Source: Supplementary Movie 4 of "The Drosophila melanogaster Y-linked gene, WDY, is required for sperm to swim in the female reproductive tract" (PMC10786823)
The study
The authors make CRISPR deletions in WDY, a gene that earlier RNAi work linked to male fertility, and compare sperm from mutant and control males in the male and female reproductive tracts.

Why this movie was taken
It is one of a set showing sperm dissected from the male seminal vesicle or the female uterus, from control or WDY males. Here, wild-type (Canton S) females were mated to WDY mutant males and dissected 30 min after the start of mating. The uterus was torn open in a 15 µl drop of PBS on a slide, and regions around the released sperm mass were filmed. Single brightfield view, 50x objective, no fluorescent marker; grey levels show only optical contrast. The methods give 8 s clips at 60 frames per second; this file has 200 frames and appears cropped, so its exact duration and playback speed are unsure. No scale bar or clock; the large granular mass is not labelled.

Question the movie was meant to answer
Do the tails of sperm from WDY mutant males move after recovery from the uterus, and if so, how and how fast?

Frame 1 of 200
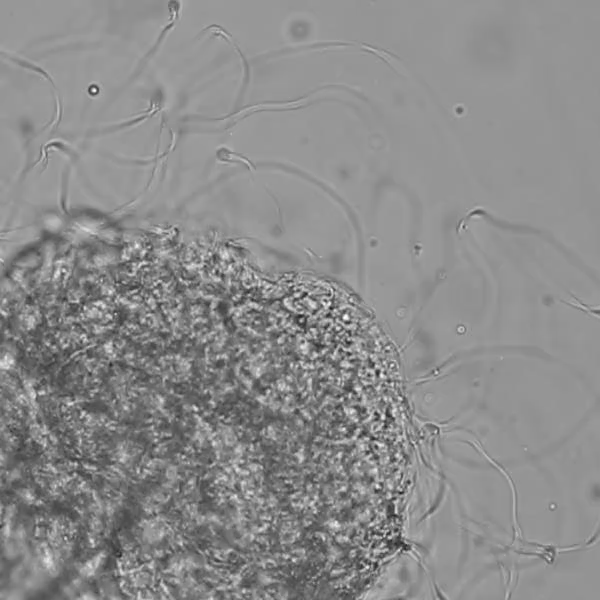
The WDY mutant sperm have been transferred to the female, so these males can make, ejaculate and deliver sperm, and the open question is whether the tails still work. A *D. melanogaster* sperm is almost all flagellum, about 1.8 mm long in other work, with a short needle-like head. Its tail holds one axoneme running beside mitochondrial derivatives, and dyneins sliding the microtubule doublets produce travelling bends. In normal matings, sperm in the uterus beat actively and, helped by female muscle contractions and seminal fluid proteins, enter the seminal receptacle and spermathecae, with storage usually under way by 30 minutes. WDY encodes a WD-repeat protein, probably acting in the axoneme, so its loss could stop the beat or change its frequency, shape or direction.

Here, long tails leave the edge of the dense granular mass as broad arcs and loops into the PBS, fading as they leave the focal plane. Several fold into tight hairpins, some with knob-like tips, which could be sharp bends or tails seen end-on. The mass is probably packed sperm with seminal material, perhaps with uterine tissue; a few filaments are visible within it. The tails look intact and flexible, but curvature in one frame cannot distinguish active bending from passive coiling. Motility remains untested.

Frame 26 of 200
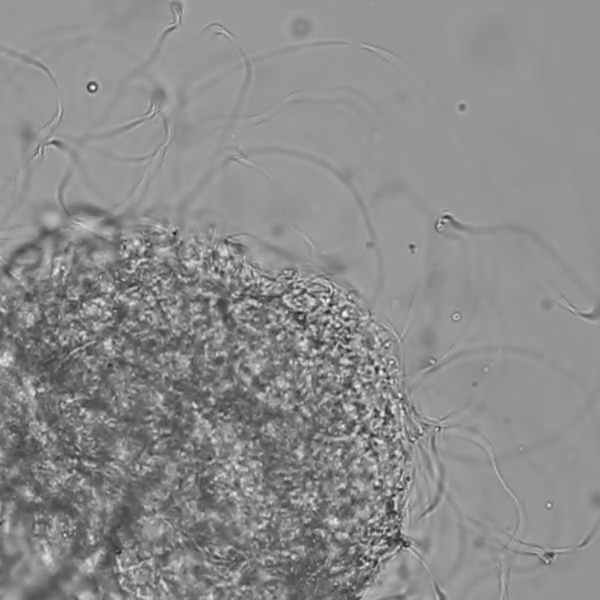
The WDY mutant tails beat after recovery from the uterus, each with its own rhythm. The granular mass shifts only slightly and as a whole, while the wavy tail above it sharpens and fades about every three frames, the tail beside the small bead kinks about every six, and the folds at the top and lower right alternate between knob and loop every 13 to 15. Drift or flow could hardly give neighbouring tails such different repeating cycles. The likely driver is dynein sliding axonemal doublets, so losing WDY does not abolish force generation.

The tail leaving the right flank shows a bend that travels: from about frame 16 its outward bulge slides away from the mass toward the lower-right fold, and by frame 26 a new shoulder has formed behind it. The free hairpin beyond the flank also shifts toward the mass, about four times as far as the nearest particle, and its tip curls; part of that shift could still be flow. If the file keeps the methods' 60 frames per second, these cycles run at roughly 4 to 20 Hz, but without control sperm I cannot call the beat normal or slow.

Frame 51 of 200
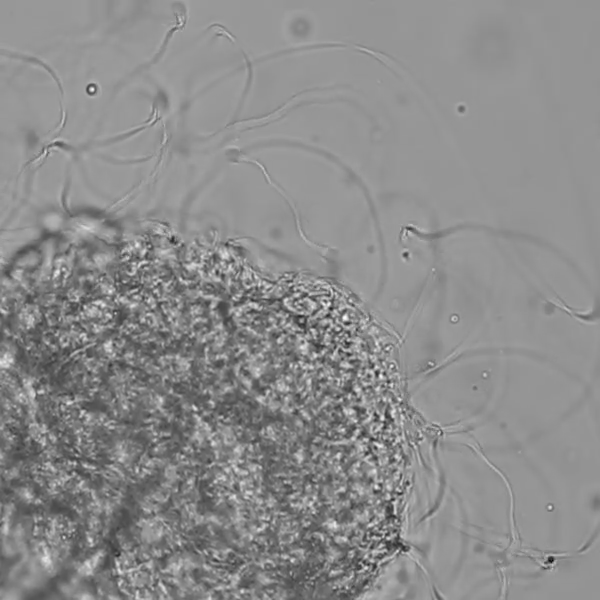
The WDY mutant tails complete many bending cycles in this stretch, on top of a slow advance of the free hairpin. Its near fold coils into a ring and uncoils about every six to seven frames, and moves a step closer to the mass with each cycle, while the far end of its trailing limb barely moves and its closest particle drifts only a small fraction as far. Probably dynein-driven bends arriving at the fold carry it forward, although a pull from an out-of-focus part of the tail is possible.

Just above the mass, a gently wavy tail flickers in and out of focus about every three frames while a longer stretch of it gradually comes into view, so this flagellum bends in depth. On the tail leaving the right flank, the outward bulge finishes passing into the lower-right fold by about frame 30; the tail then holds nearly still to frame 51, so here the bend comes as a single pulse followed by a pause. The lower-right fold itself keeps cycling about every 12 frames. The broad arc nearer the mass bows slightly further.

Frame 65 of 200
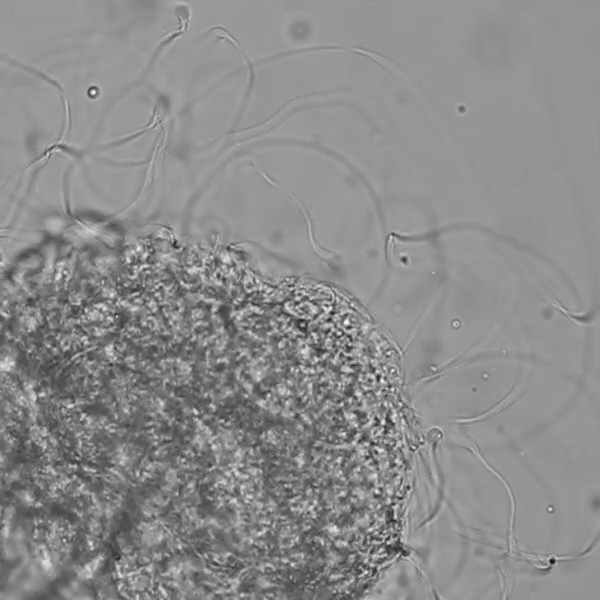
The WDY mutant tails are doing two things at once: slow drift of the large hairpin, and fast bending along individual tails. The wavy tail just above the mass is sharp along most of its length at frames 51, 54 and 57 and broken or nearly gone at frames 52 and 58, so it repeats about every three frames, near 19 Hz if frames are 60 per second. Sharp stretches that come and go while its neighbours stay clear suggest bends passing through depth. With only three samples per cycle, their direction along this tail cannot be read.

Other tails are slower. The lower-right fold passes from a dark knob through an open loop and back over about 12 frames, with each step visible in neighbouring frames. Dynein motors on different sperm therefore seem to run at different rates in the same drop. The free hairpin still advances toward the mass and its hook opens into a longer limb, while nearby particles barely move or drift differently. Probably the small bends push this fold along.

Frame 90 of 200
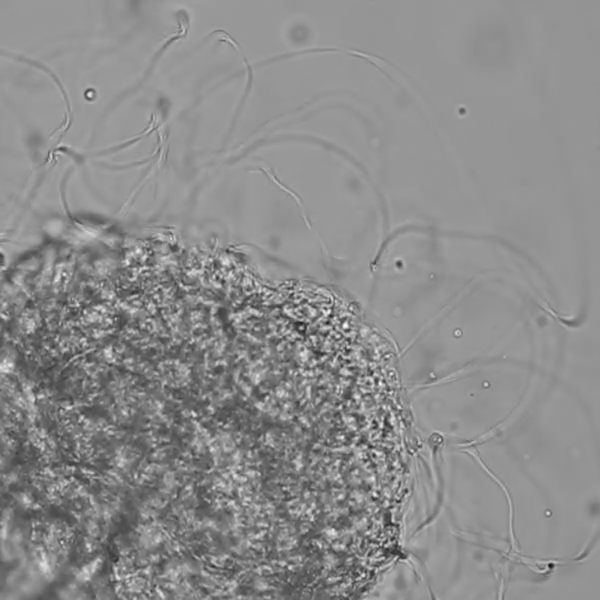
The WDY mutant tails are still active, and a second travelling bend runs along the tail leaving the right flank. Between about frames 65 and 80 its outward bulge slides from mid-tail to the lower-right fold while a new shoulder rises near the mass and follows it; the tail then settles. The bend moves away from the mass, which drift cannot produce and propagated dynein sliding can. Because no head is visible, I cannot say whether it runs toward the head or the tail tip.

The free hairpin shows both a shape change and net displacement. Its sharp corner rounds into a smooth arch while its near fold, switching between compact knob and open hook every six to seven frames, advances toward the mass. The far fold moves less far. Pushing by its own bends remains more likely than drift, though a pull from out-of-focus tail is possible.

The wavy tail keeps its three-frame flicker and the lower-right fold its slower opening and closing, so losing WDY leaves a working motor. On the right flank a large loop extends outward, changing its long-range curvature.

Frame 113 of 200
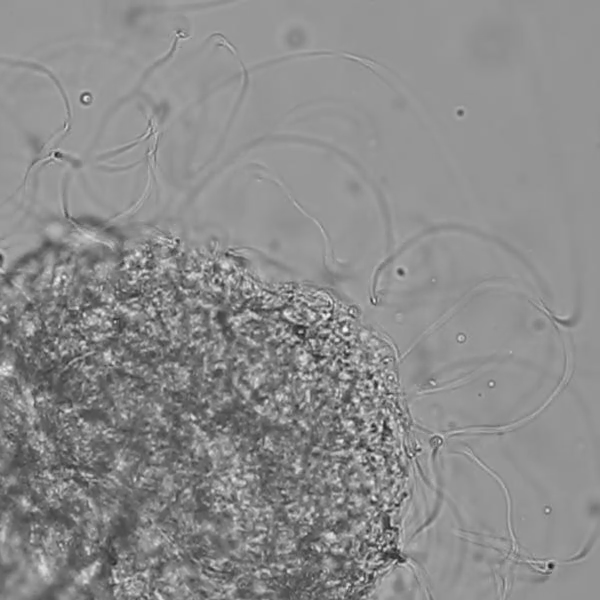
The WDY mutant tails remain active, and the free hairpin now advances mainly by changing shape rather than by moving as a unit. Its near fold pushes farther along the mass's flank while its far fold hardly shifts, and the flatter top of the limb rounds into an even arch. The nearest particle moves the same way, but much less. The fold opens into a hook and closes to a knob about every six frames, near frames 91, 97 and 103, as small kinks run down the limb into it. Bends feeding into the fold, driven by local dynein sliding, fit this better than drift.

A third bend passes along the tail leaving the right flank, from about frame 98 to 112, again away from the mass and again after a pause. The large loop swings outward and comes into focus over a long stretch. The lower-right fold repeats every 12 frames, stepping smoothly between neighbouring frames, so this slow rhythm is real rather than a faster beat poorly sampled; the wavy tail repeats every three. The motor evidently keeps working without WDY; whether its beat is normal needs control sperm.

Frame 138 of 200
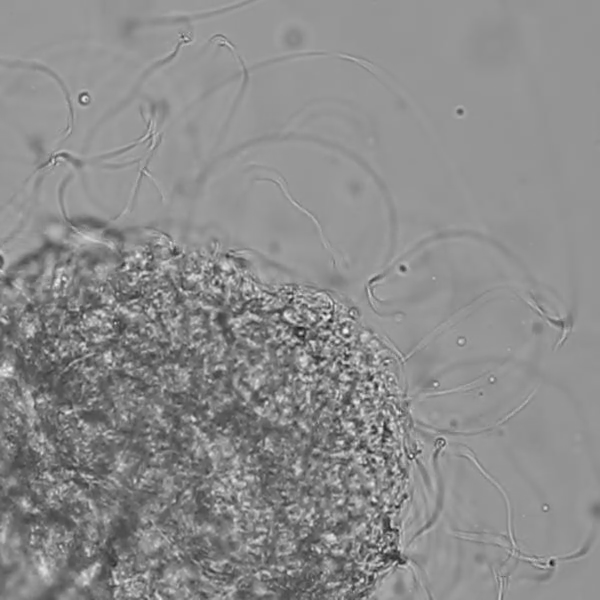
The WDY mutant tails keep bending, and the free hairpin now shows that its "tip" is a fold rather than the end of the flagellum. The compact knob repeatedly opens into a hook, revealing more tail that curves back beneath it. The bend edges back along the flank while the nearest particle barely moves, so local reshaping by dynein-driven sliding remains likelier than flow. The back-and-forth between knob and hook suggests bends passing through the fold and turning it in depth.

On the large right-flank loop, a shallow kink forms on the outer stretch and moves outward toward the hairpin's far fold between about frames 120 and 131; the outer stretch then leaves focus, so the loop bends in depth as well as in the plane. At the mass's upper edge, a smoothly arched tail straightens, and a forked outline appears, probably a new sharp bend or a second tail crossing it.

The lower-right fold completes two cycles 12 frames apart, staying in place, and the wavy tail still flickers every three frames. The tail leaving the right flank stays nearly still, in a pause between bends.

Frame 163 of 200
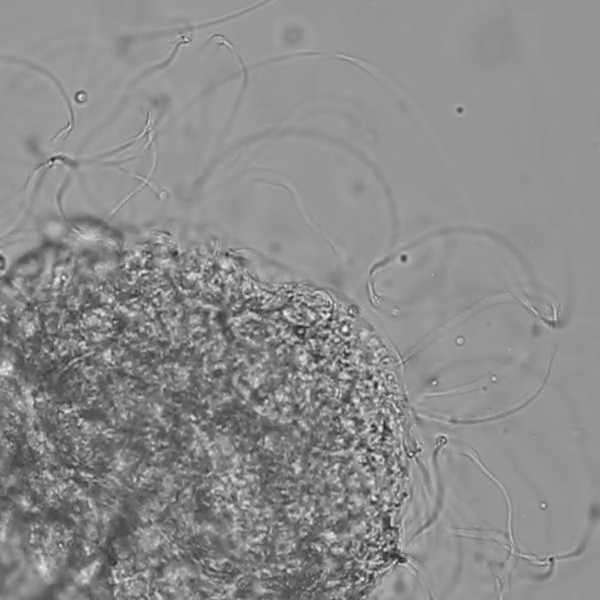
The WDY mutant tails keep bending, but the large hairpin has stopped advancing. Its near fold now shifts slightly back along the mass's flank, in step with the nearest particle, so this small movement could be flow. Its far fold still moves toward the mass, however, which shortens the span between the folds and fits bends being reshaped independently along one tail.

The right-flank loop comes back into focus and now appears to run up to that far fold. The hairpin I called free may therefore be tethered to the mass, and some of its earlier travel may have been a pull from the loop, although the two could simply cross. At the mass's upper edge, the forked outline opens into an X and closes again about every ten frames, favouring two crossing tails, at least one of them beating.

Folds at the top and lower right each alternate between compact and open about every 12 frames while staying nearly in place, and the tail beside the small bead kinks about every seven. Each cycle can be followed through neighbouring frames, so these are separate rhythms in separate tails, which supports dynein-driven beating without WDY.

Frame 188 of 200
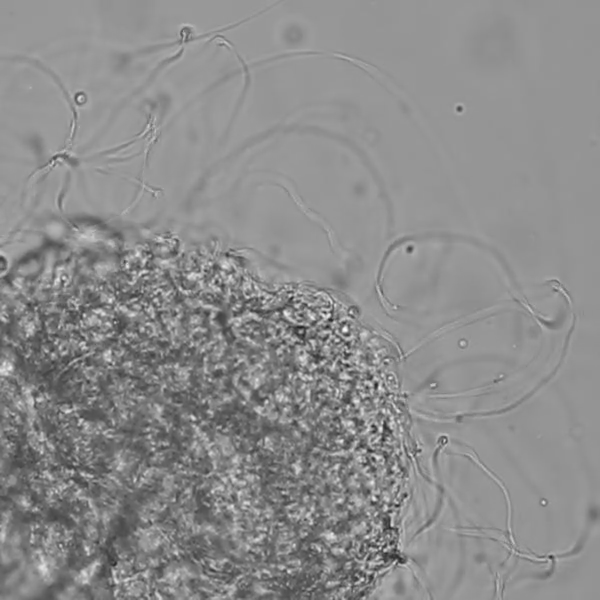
The WDY mutant tails remain active, and the tail leaving the right flank carries another travelling bend. After a pause of about 60 frames, its bulge slides away from the mass into the lower-right fold between about frames 171 and 187, with a new shoulder following behind. The intervals between these bends are uneven, so in this tail the motor fires in single pulses rather than a steady beat, while the lower-right fold beside it cycles every 12 frames throughout.

The right-flank loop moves outward, away from the mass, while the large hairpin opens. The loop's outer stretch bows outward and its upper end resolves as a separate hook beyond the hairpin's far fold, which has hardly moved. This weakens my suggestion that the loop tethers or pulls the hairpin; crossing tails now look likelier, although overlap at the fold still hides the connection. The hairpin's sharp near corner relaxes into a smooth arch. That limb retreats from the mass by about as much as the nearest particle, so flow could explain its displacement, while its rounding and the loop's larger excursion still fit local dynein-driven bending.

The wavy tail keeps its three-frame flicker.

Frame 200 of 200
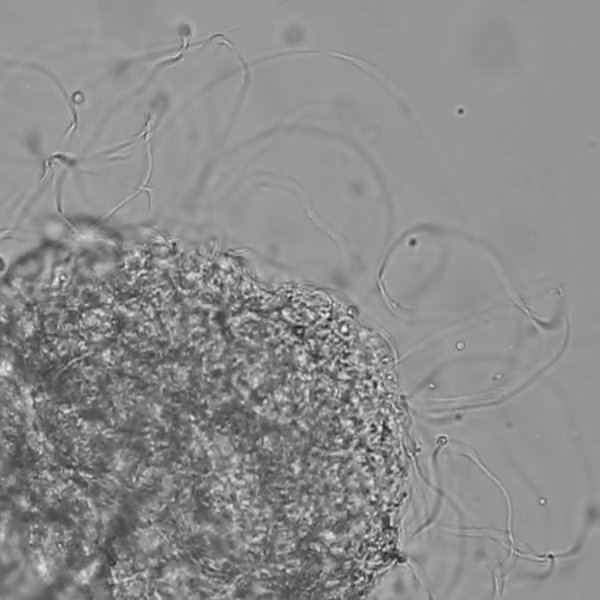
The WDY mutant tails are still bending at the end of the clip, and the tails above the mass show how different their rhythms are. The tail beside the small bead kinks, smooths and kinks again within about six frames, and each kink moves toward the mass while the bead barely moves. Its neighbour, running down to the mass, bulges, relaxes into a smooth arc and bulges again over nine to ten. The lower-right fold still takes about 12 and the wavy tail about three. These are separate rates in separate tails, each resolved frame by frame.

The right-flank loop reverses its outward swing: its outer stretch pulls in and its lower stretch lifts, farther than the nearby particles. The large hairpin's arch rises about as much as its enclosed particle, so flow could explain that.

Losing WDY therefore spares dynein-driven bending and its travel along the tail. In the companion clip of control sperm from the uterus, most tails cycle every three to four frames, so many mutant tails here look slower, although the wavy tail matches the control rate. One clip of each cannot settle how general that is, or whether slowing, waveform or entry into storage limits fertility.

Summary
Each sperm is nearly all flagellum. In other work, dynein-driven sliding of axonemal doublets bends the tail, and this beat, together with female muscle contractions and seminal proteins, helps bring sperm into storage. Here, WDY mutant sperm had reached the uterus, and their tails extended from a dense mass that shifted slightly as a whole while its interior hardly changed. It may be packed sperm, nearly immobile inside, or partly other uterine material.

The tails bent throughout, each at its own rate. The wavy tail above the mass repeated about every three frames, the tail beside the small bead every six or seven, the large hairpin's fold every six to seven while it advanced, crossing tails every nine to ten, and folds at the top and lower right about every 12. The tail leaving the right flank stayed still between four single bends, near frames 16 to 30, 65 to 80, 98 to 112 and 171 to 187, each travelling away from the mass. Slower changes ran alongside: the hairpin's near fold advanced toward the mass to frame 113, stalled and then retreated slightly with a nearby particle, and the right-flank loop swung out and then in.

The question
Do they move: yes. Travelling bends and steady, different rhythms in neighbouring tails rule out drift alone, and the hairpin advanced about four times as far as its nearest particle.

How: bends travel along the tails, partly in depth, often ending at a sharp fold; some tails beat steadily and one fires isolated bends. Direction is clear in the right-flank tail (away from the mass) and the tail beside the bead (toward it), but no head is visible, so it cannot be tied to head or tail tip.

How fast: rates in frames are clear, from about 3 to 15 frames per cycle. At the methods' 60 frames per second these would be about 4 to 20 Hz, with the folds near 5 Hz; the file's frame rate is not confirmed. In the companion control clip most uterine tails cycle every three to four frames, about 17 Hz at that rate, close to the 15 Hz published for sperm of other control males (PMC5765343). Fast cycles dominate about a quarter of the moving tail regions here and about three-fifths in the control. Most mutant tails therefore look slower, but this is one clip of each, and there is no scale bar for speed in distance.

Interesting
First, control sperm also have sharp folds that cycle between knob and hook, but about every 3.5 frames instead of 12. A characteristic flagellar bend is also reported in uterine sperm of other males (PMC5765343). The folds are thus probably a normal feature whose cycling is slowed here. I am fairly confident of the difference in these clips; tracking folds in many sperm of both genotypes would test it.

Second, sperm normally beat faster once in the uterus (PMC3098850, PMC5765343). In the companion seminal vesicle clips both genotypes are often near ten frames per cycle, though dense tangles make that rough. WDY mutant sperm may therefore swim but fail to speed up after transfer, with a few exceptions such as the wavy tail. Confidence is low to moderate; paired recordings from both organs at a known frame rate would test it. Older work found that sperm lacking kl-1, a fertility factor suggested to be WDY, are motile but not stored (cited in PMC5765343).

Third, tails loop out but none clearly swims free of the mass. Control tails also stay looped around tangles, so this need not be a mutant defect. Labelled heads, gentle dispersal of the mass and longer recordings would show whether single mutant sperm progress.

